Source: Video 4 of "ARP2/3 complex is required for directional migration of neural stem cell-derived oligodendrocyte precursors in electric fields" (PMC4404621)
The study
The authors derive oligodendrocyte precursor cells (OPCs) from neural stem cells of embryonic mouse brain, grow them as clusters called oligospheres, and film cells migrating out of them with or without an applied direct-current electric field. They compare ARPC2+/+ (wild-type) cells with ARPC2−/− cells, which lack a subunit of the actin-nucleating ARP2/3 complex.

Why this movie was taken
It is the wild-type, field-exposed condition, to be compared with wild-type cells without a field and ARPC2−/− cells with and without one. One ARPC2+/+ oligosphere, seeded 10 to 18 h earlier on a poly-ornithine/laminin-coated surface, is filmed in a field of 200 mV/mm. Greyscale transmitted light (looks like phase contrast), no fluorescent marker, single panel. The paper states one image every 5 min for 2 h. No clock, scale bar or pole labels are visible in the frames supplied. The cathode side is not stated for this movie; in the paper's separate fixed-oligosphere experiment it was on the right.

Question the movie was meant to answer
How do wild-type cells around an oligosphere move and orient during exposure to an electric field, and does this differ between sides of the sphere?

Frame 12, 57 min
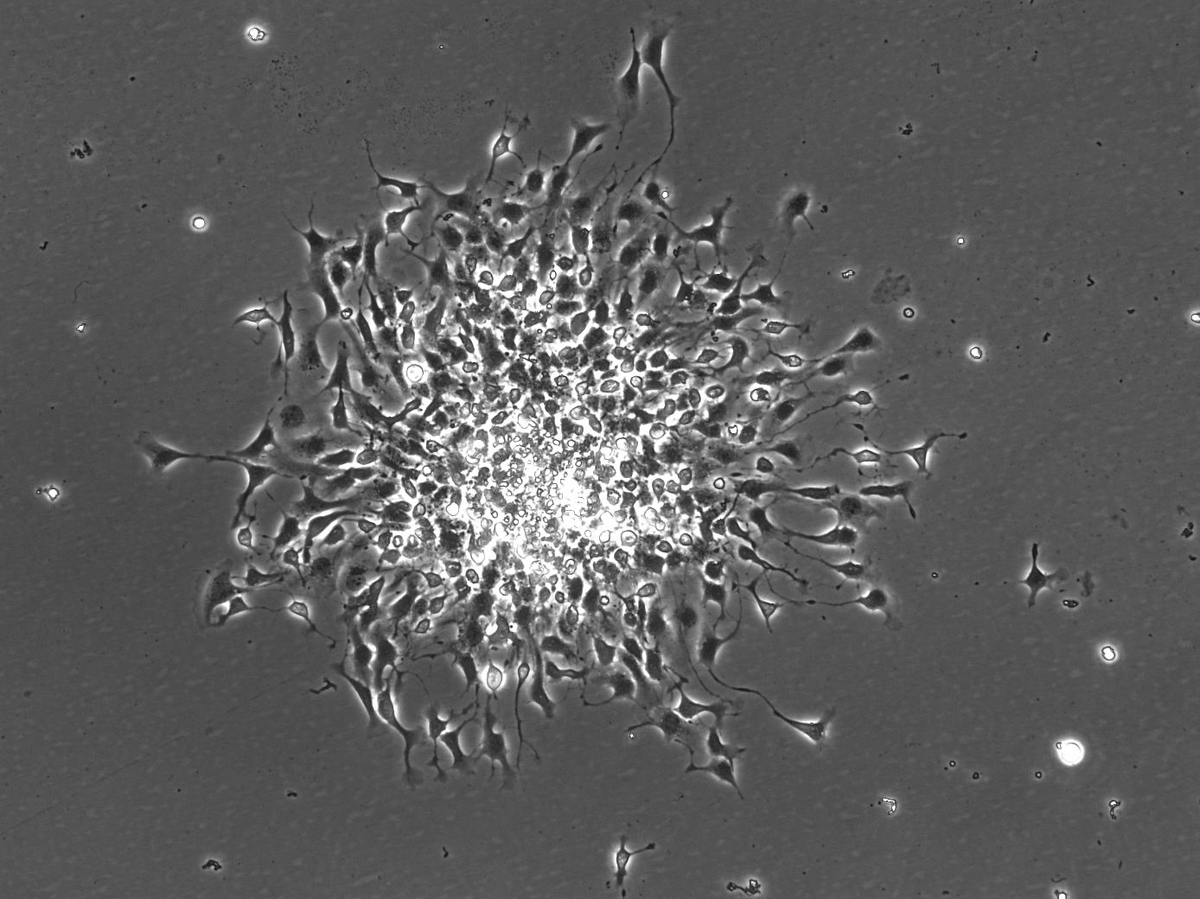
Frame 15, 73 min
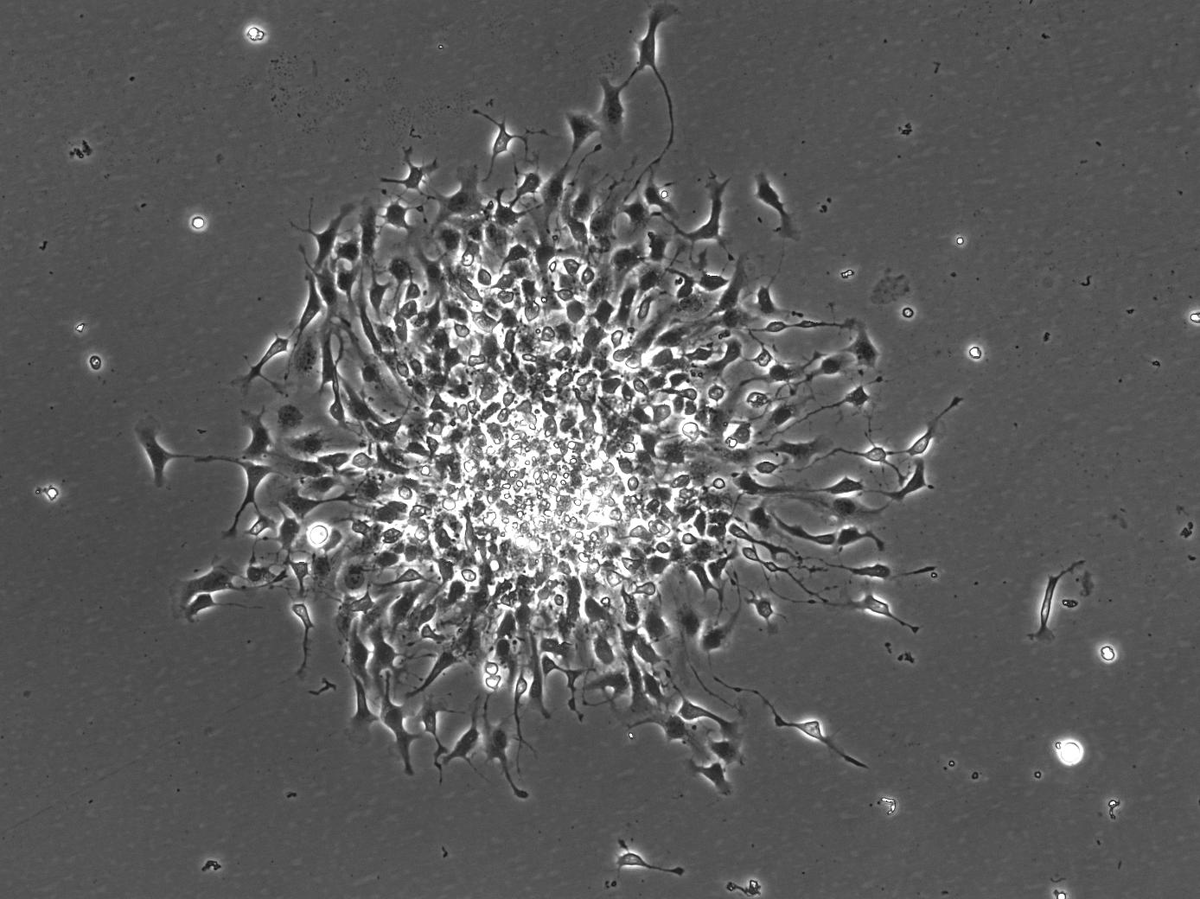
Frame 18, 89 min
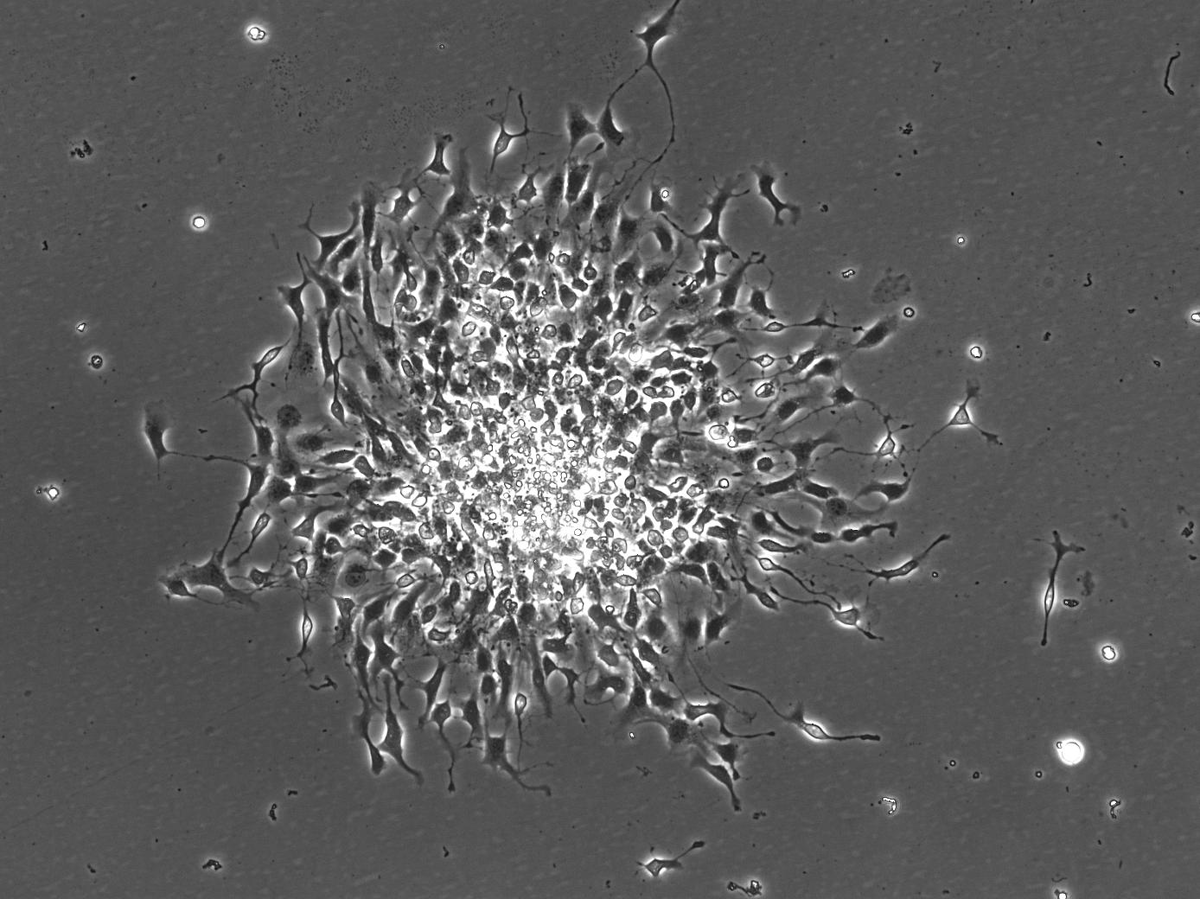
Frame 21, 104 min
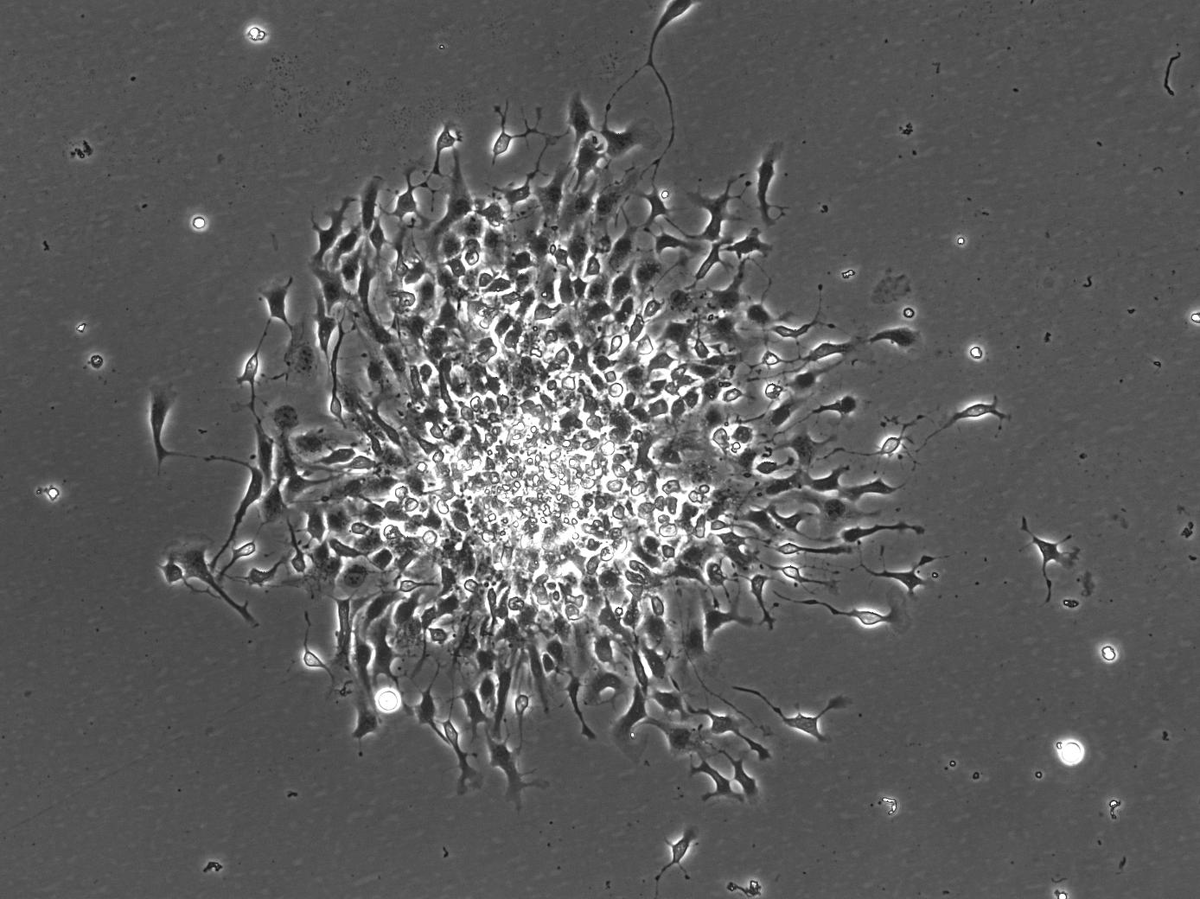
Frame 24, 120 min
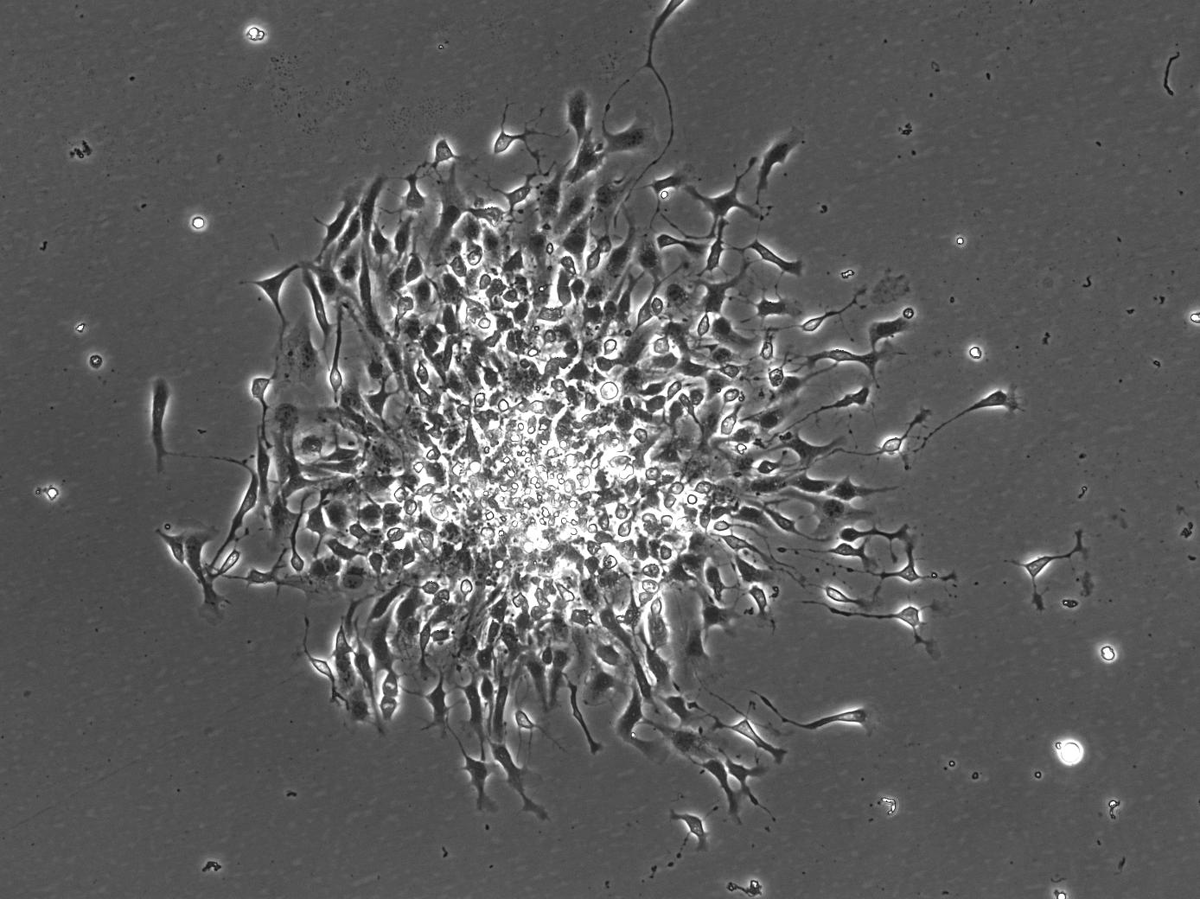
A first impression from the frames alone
A cell that leaves the inward flank against the drift swings from along the axis to across it once nearly free of neighbours. Seen: the tip cell creeps outward on a long radial process until about 78 min, separates at about 83 min, then narrows. From about 99 to 120 min it lies as a slender bipolar cell across the shared drift axis, with little further travel. The notes discuss tangential alignment mainly for crowded rim cells. This cell has almost no visible contact, so crowding or sheet geometry explains its turn less well. Established: several cell types align perpendicular to an applied field. Inference: the field may set an axial (headless) alignment apart from migration direction, so orientation and travel would be two separate responses. Its tangential direction is also perpendicular to its old tether, so recoil after release remains possible.

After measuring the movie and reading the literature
Edge cell makes a right-angle turn while tethered
One cell creeping out of the cluster against the general direction of travel turned from along to across the electric field by growing a new front at one end while still held by a thin thread, and the few free cells in the paper's other films do not show that the field causes such turns.

What decides cause, switching or rotating the field on the same cells, cannot be done with these files; only what the cell did is established.

The turn is real, in one cell. At the left, anode-facing edge of the sphere, the cell points outward within 10 degrees of the field axis until 52 min, passes 20, 31, 67 and 73 degrees between 57 and 73 min, and stays at 79-89 degrees from 94 min, once the thread has thinned. Drift is a few pixels.

The cell does not come free. A thread joins its lower shoulder to the rim to 120 min, fading about threefold. In the last two frames one null band outscored it, so there the picture carries the claim. Most rotation was over while the process was thick, which excludes recoil.

Nor is the pose headless. Around 57-68 min the outward lamella gives way to two opposed fronts; the lower shrinks to a spike, the upper becomes a fan and advances 49 pixels in 52 min. Orientation and travel agree. Competition between fronts is a common way for process-bearing cells to turn (established knowledge).

Does the field set the axis? Strongly across-field fragments of free-cell tracks number 2 of 6 here, 1 of 14 in the other wild-type field movie before reversal, and 2 of 6 in the wild-type movie without field. This movie does not differ from no field (p = 0.70), nor do pooled field movies (p = 0.38). Against my reading, it is somewhat more perpendicular than the other field movie (p = 0.076), and a second contact-free cell here also lay across the field for about an hour before extending a cathodal process. Samples are small and fragments not independent. One no-field cell, in the knockout movie, made a similar swing after leaving its process; it is a weak control, since genotype differs, and I found no wild-type no-field twin. A sideways pause before a cathodal turn is possible, but 0 of 7 anode-side fragments in the other field movie show it.

The source paper already shows this cell: Fig 5E marks it with a vertical arrow, and Fig 6B appears to plot its displacement. Figs 5I and 7 report average cathodal bias. The Fig 5E arrow points down, opposite to the lamella and advance; this hardly alters the cosine. Perpendicular alignment in fields is recognised for many cell types; a rat OPC study reports cathodal leading processes. What is left is the time course of one ordinary turn.

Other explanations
1) Field sets a perpendicular (headless) axis. For: 2 of 6 free-cell fragments here (the focus cell, and a contact-free right-hand cell at 68-86 deg in f5-11, across by eye to about f18). Against: 1 of 14 fragments in Video 1 before reversal; pooled field wild-type mean cos2theta +0.19 (28 fragments) v no-field -0.13 (6), p = 0.38, i.e. not more perpendicular in the field; this movie v no-field Video 2, p = 0.70; the focus cell has one front. Low power. About 8%.
2) Incomplete cathodal repolarisation, paused across the field. For: the anodal front is lost; the right-hand cell later extends a cathodal process; the paper reports mean cathodal orientation. Against: the focus cell holds about 80-90 deg for 30 min with no cathodal front; 0 of 7 anode-side Video 1 fragments are strongly across-field. About 20%.
3) Recoil after release. Against: rotation precedes thinning and the thread persists. Under 3%.
4) The taut stem itself favours fronts at right angles. T shape fits; untested. About 4%.
5) Drift or splice artefact: under 1%.

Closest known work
PMC4404621 (opened): nearest; Fig 5E displays and marks this cell. Left over: only the time course of its turn, the persistent tether and the arrow's direction. PMC12193095 (opened, passages): states that many galvanotaxing cell types align perpendicular to the field and models it; same idea, but simulations, no OPCs, no tether. PMC5133942 (opened, passages): rat OPC leading processes tend to orient cathodally; the passages found mention no perpendicular cell alignment. PMC2702840, PMC10376471: search hits, not opened.

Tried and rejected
Recoil on release: rejected. Drift: rejected. Headless axis: rejected for the focus cell, one lamella. General perpendicular alignment of isolated cells: not supported, not excluded. Limits: fragments are not independent cells, some may include debris or merged cells, Video 5 gave none, and n = 6 v 6 has little power. The measure does detect a perpendicular cell (focus cell, -0.98). In field knockout Video 5, a tethered edge cell changed angle by eye without completing such a turn.

